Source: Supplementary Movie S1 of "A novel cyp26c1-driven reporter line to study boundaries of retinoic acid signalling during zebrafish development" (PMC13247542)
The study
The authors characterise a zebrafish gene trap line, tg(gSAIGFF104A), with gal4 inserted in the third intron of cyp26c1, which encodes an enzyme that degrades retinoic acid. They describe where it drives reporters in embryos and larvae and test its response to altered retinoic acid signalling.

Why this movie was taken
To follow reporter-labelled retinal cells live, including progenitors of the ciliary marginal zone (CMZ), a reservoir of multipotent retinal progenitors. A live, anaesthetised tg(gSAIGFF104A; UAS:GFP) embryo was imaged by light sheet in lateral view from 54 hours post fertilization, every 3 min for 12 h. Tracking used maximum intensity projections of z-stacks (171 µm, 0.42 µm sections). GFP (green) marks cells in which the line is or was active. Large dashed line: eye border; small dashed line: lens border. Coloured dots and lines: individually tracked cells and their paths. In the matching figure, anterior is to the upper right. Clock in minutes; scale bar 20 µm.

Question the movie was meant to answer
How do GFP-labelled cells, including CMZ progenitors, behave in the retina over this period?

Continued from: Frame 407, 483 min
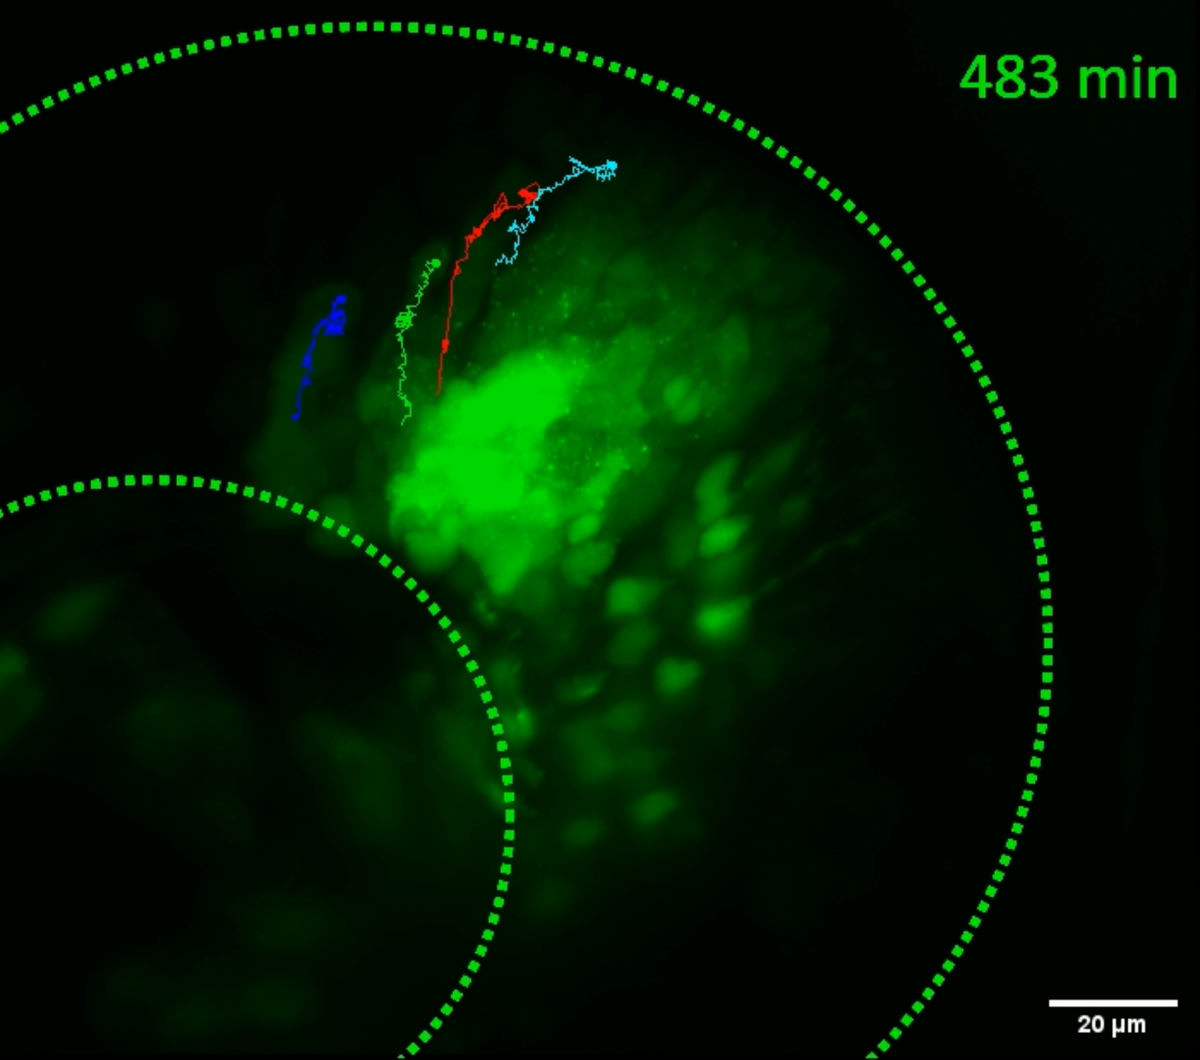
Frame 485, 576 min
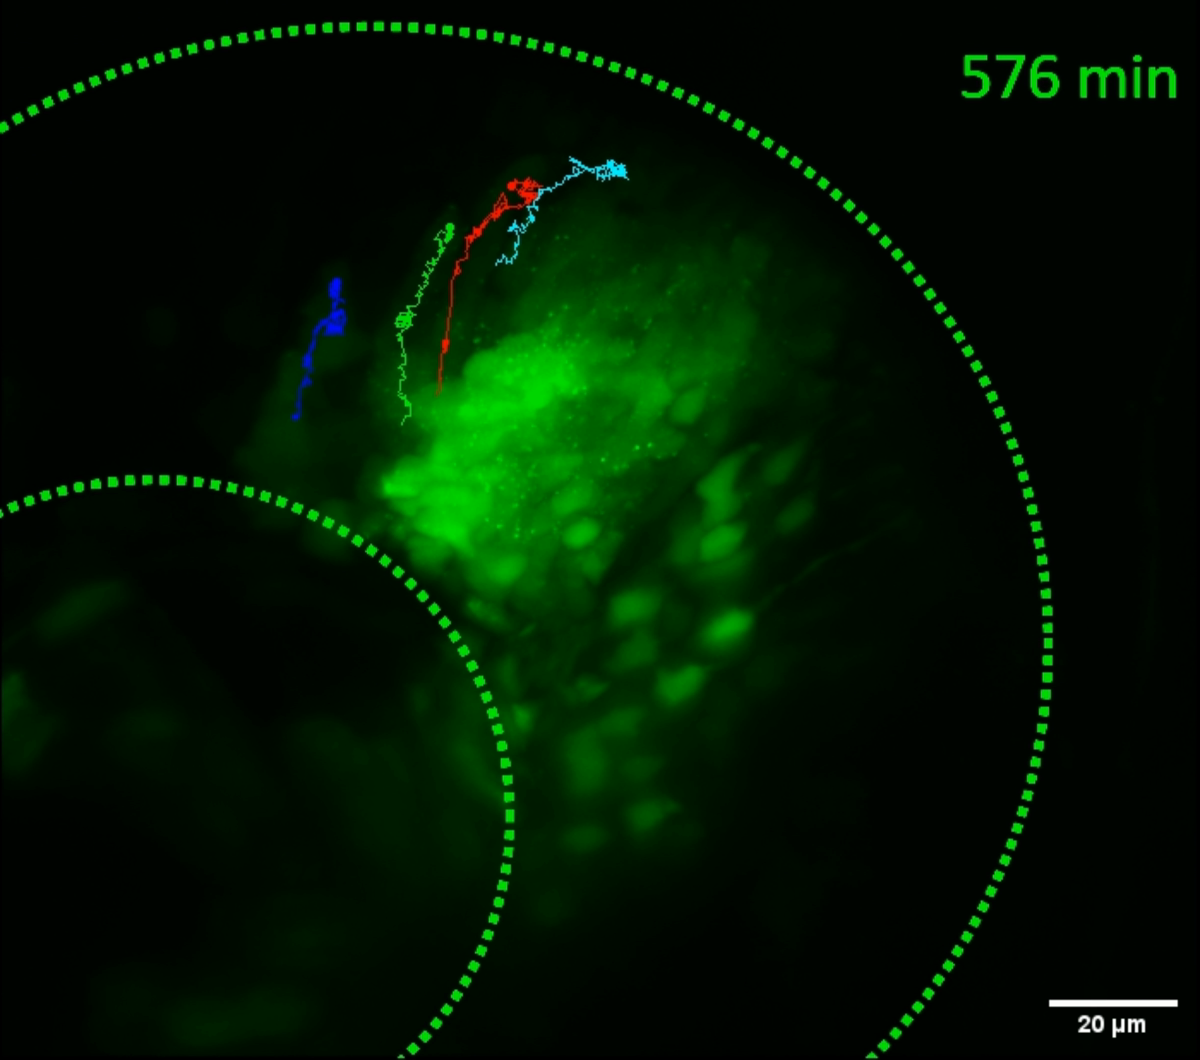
The outer pair of tracked retinal cells has now stayed near the same position for much longer than in their earlier pauses, so they may be reaching their layer. The outermost cell nets about 1 µm and the fast sector-edge cell only slips about 2 µm sideways and back. Neither visibly divides. Hovering alone does not make them postmitotic, because progenitor nuclei also move stochastically between divisions in the zebrafish retina (PMC2791877), their GFP is now faint, and projection hides movement in depth. Daughters pausing between divisions and differentiating cells both fit.

The speckled-group cell keeps migrating outward, about 6 µm, mostly by 546 minutes. The likely CMZ cell adds 2–3 µm by about 513 minutes, then pauses, so nearness to the lens no longer predicts motion.

The sector's core dims progressively, leaving a patchy population in which single cells are easier to see, while many flank cells stay bright. Reduced reporter production with GFP turnover or dilution is possible, as is tissue rearrangement in depth. The neuron-like cell again shifts slightly with its neighbours, consistent with local tissue deformation.

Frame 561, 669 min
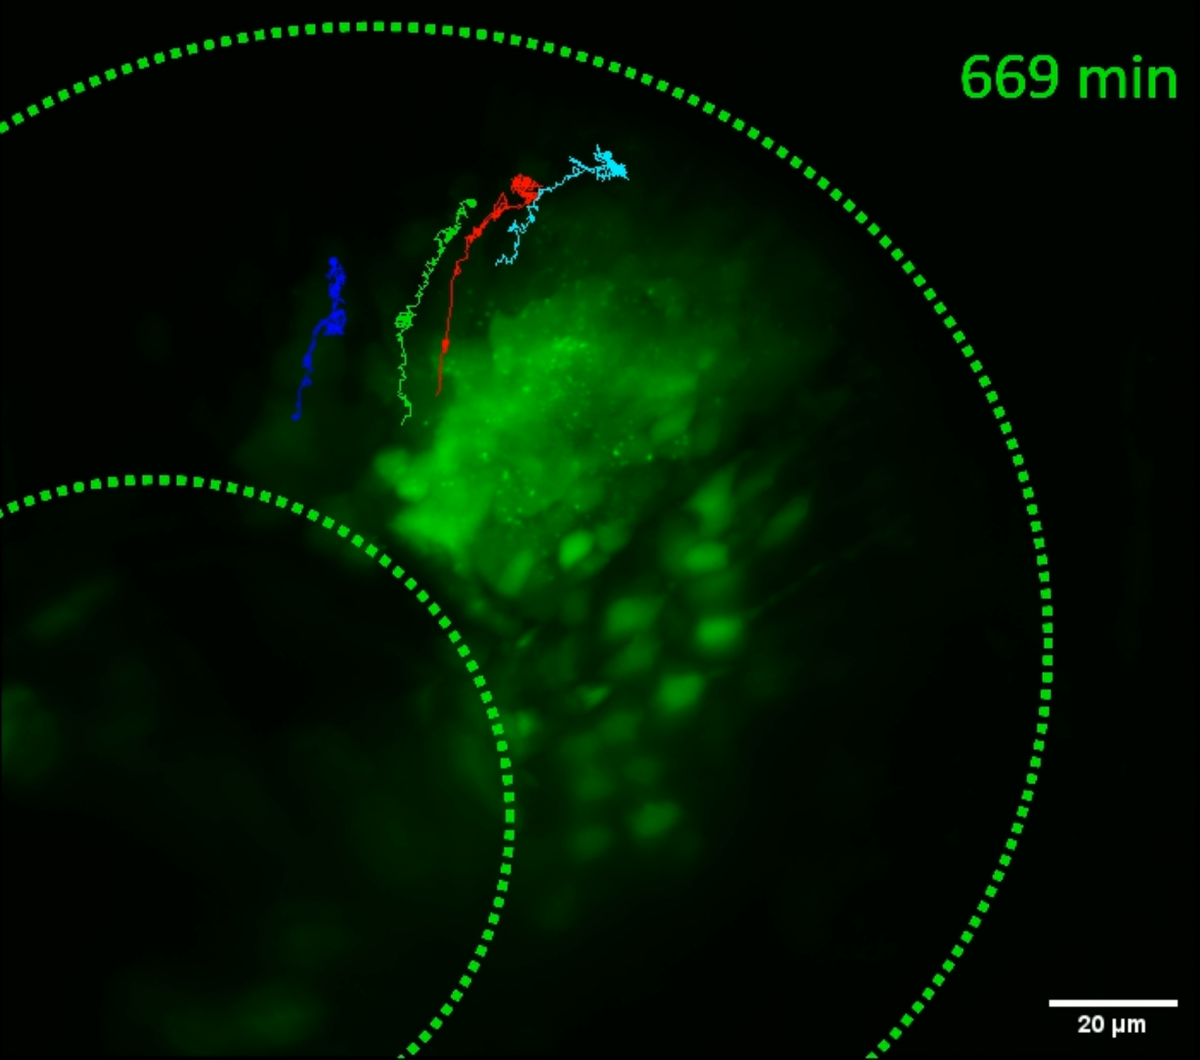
A labelled cell at the lens-side edge of the core probably divides, the clearest sign in this interval that the labelled population near the CMZ still contains progenitors. This untracked cell rounds up from about 641 minutes into a ball some 8 µm across with mottled GFP. By about 663 minutes it is cleft, and at 669 it consists of two rounded lobes of about 5 µm each. Rounding for about 20 minutes followed by a split within minutes fits mitosis and cytokinesis. Without a nuclear marker, two cells separating in projection cannot be fully excluded.

The two tracked cells that lag behind still move outward in bursts. The speckled-group cell barely advances until about 621 minutes, then gains most of its roughly 5 µm. The likely CMZ cell resumes after its pause and nets 3–4 µm. The fast sector-edge cell keeps hovering, which fits it having reached its layer. The outermost cell makes an excursion of about 3 µm around 639 minutes and only partly returns, so its position is less fixed. No tracked cell visibly divides.

The core dims further, especially its outer part, while flank cells remain bright, consistent with local GFP loss or cells shifting in depth.

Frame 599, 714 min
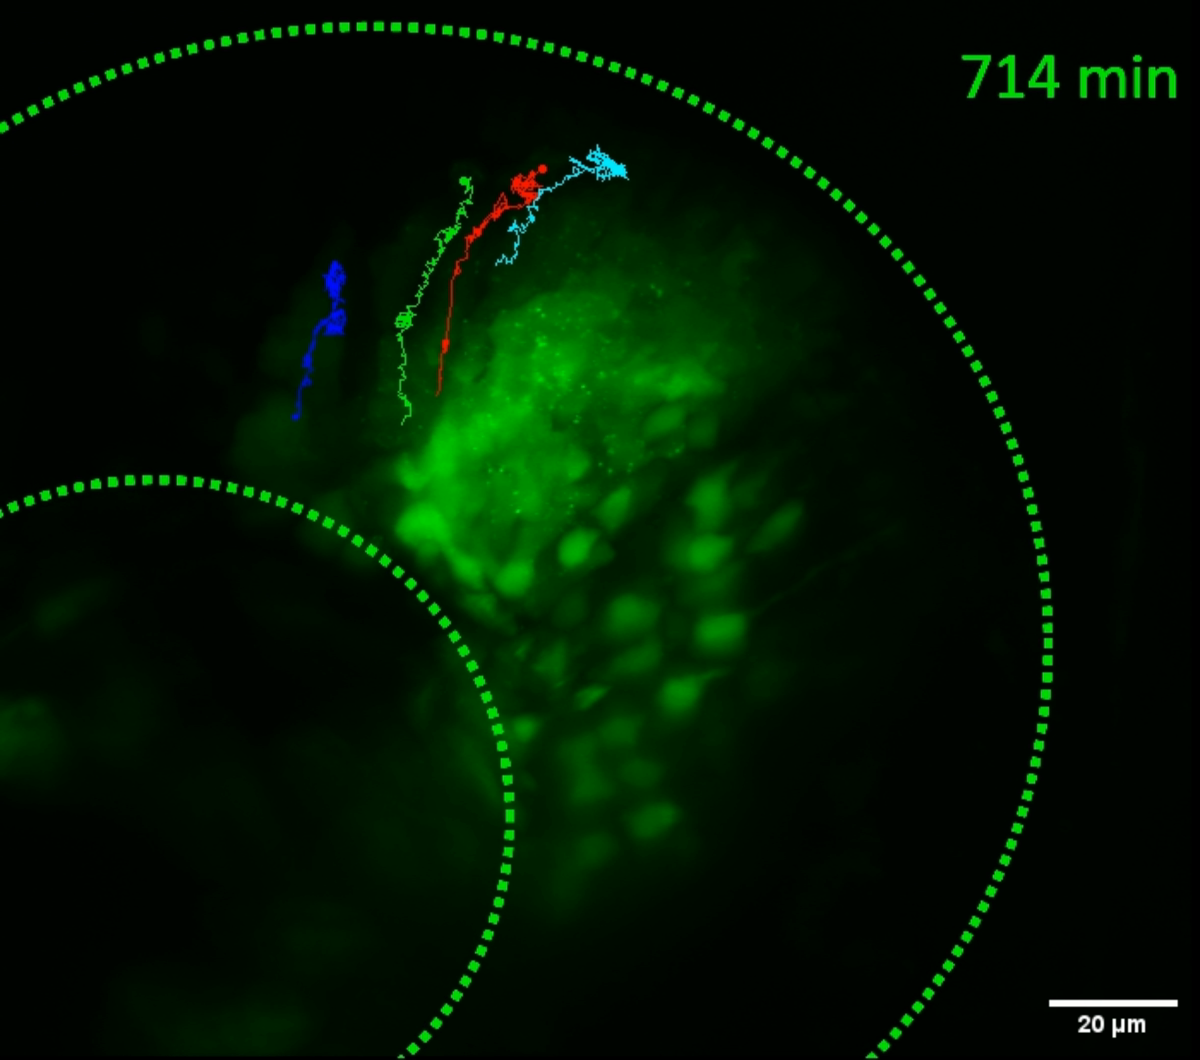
The labelled retinal cells are still repositioning at the end of the 12 hours. The fast sector-edge cell, after hovering for more than two hours, moves outward again by 3–4 µm, almost all after 699 minutes, so my view that it had reached its layer is weakened. The speckled-group cell gains about 3 µm, mainly by 684 minutes, then slows. The likely CMZ cell and the outermost cell only waver, so each cell still keeps its own schedule.

The two lobes at the core's lens-side edge lose their roundness within minutes and become a tapered pair that stays in place and dims. Daughter cells in other neuroepithelia flatten back in the same way after cytokinesis, so a division remains the likeliest reading, although the pair never moves far enough apart to be followed as two cells. A neighbouring cell on that flank becomes rounder and brighter but stays single.

The core dims further and single cells emerge from it, through GFP loss or rearrangement in depth. The neuron-like cell barely moves, its process still extended. Intermittent outward movement continues to the end, and with a probable division so recent, the population is best read as a mixture of cycling progenitors and differentiating cells.

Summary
In the embryonic retina, progenitors at the lens-side rim (CMZ) add cells while neurons take up their positions. The cyp26c1 gene-trap line labels one regional sector with GFP, which reports present or past activity of the locus, not retinoic acid itself. Over 714 minutes the four tracked cells move away from the lens. The fast sector-edge cell and the speckled-group cell each travel about 39 µm net, and the likely CMZ cell and the outermost cell about 23–24 µm. Each keeps its own schedule: the sector-edge cell dashes about 10 µm between 102 and 129 minutes, rounds up on a trailing process at 164–182, then slows and mostly hovers after 393. The speckled-group cell rounds up, appears as two lobes at about 189 minutes, then moves in bursts. An untracked cell beside the lens rounds up and splits into two lobes by 669 minutes. On the opposite flank, the neuron-like cell and its neighbours shift around the retina and lensward, by roughly 13–18 µm. The sector dims and single cells emerge from its core, especially after 438 minutes. A mixture of cycling progenitors and differentiating cells, moving individually within a deforming tissue, fits best.

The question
The movie answers the question partly. It clearly shows labelled cells moving outward, intermittently and at individual times; the tracks at 129, 393, 576 and 714 minutes show this. One tracked cell starts beside the lens (0 minutes), where CMZ progenitors are expected, and ends about 23 µm further out, which fits a cell leaving the CMZ. Two probable divisions, at about 189 minutes in the speckled group and at 663–669 minutes at the core's lens-side edge, suggest that some labelled cells still cycle. The sector-edge cell's fast run and rounding resemble the apical migration that precedes mitosis in zebrafish retina (PMC2791877), but its cleavage is not seen. Position in a projection does not prove progenitor identity, and no fate is revealed. By 576–714 minutes the tracked cells are so faint that a division could be missed. The movie therefore supports movement strongly and proliferation moderately, without giving a division rate.

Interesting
First, the tracked cells move outward while cells on the opposite flank move around the retina and lensward (0 to 714 minutes). The neuron-like cell's process lengthens from about 26 to 32 µm in the first 207 minutes, because the body outpaces the tip; afterwards body and tip move together. The tip shifts about 14 µm in all, so it is not fixed. The retina may be deforming regionally. I am fairly confident of the motion, less of the cause; tracking all nuclei in 3D with a ubiquitous marker would separate tissue flow from migration.

Second, the sector loses GFP throughout, its outer part from the first hour, while flank cells brighten over roughly the first 200 minutes and then stay about level. The core is too bright for the display until about 393 minutes, so when its dimming began cannot be told. The locus may be shutting off in the sector and staying active in the flank, but movement in depth could mimic this. Confidence is low to moderate; a destabilised reporter or timed cyp26c1 in situ hybridisation, with depth-resolved intensity, would test it.

Third, bright puncta persist across the sector from the first frame to the last. They could be GFP aggregates, vesicles or fragments of dying cells taken up by phagocytes. Confidence is low; annexin V or active caspase-3 labelling and a microglial reporter would distinguish these.

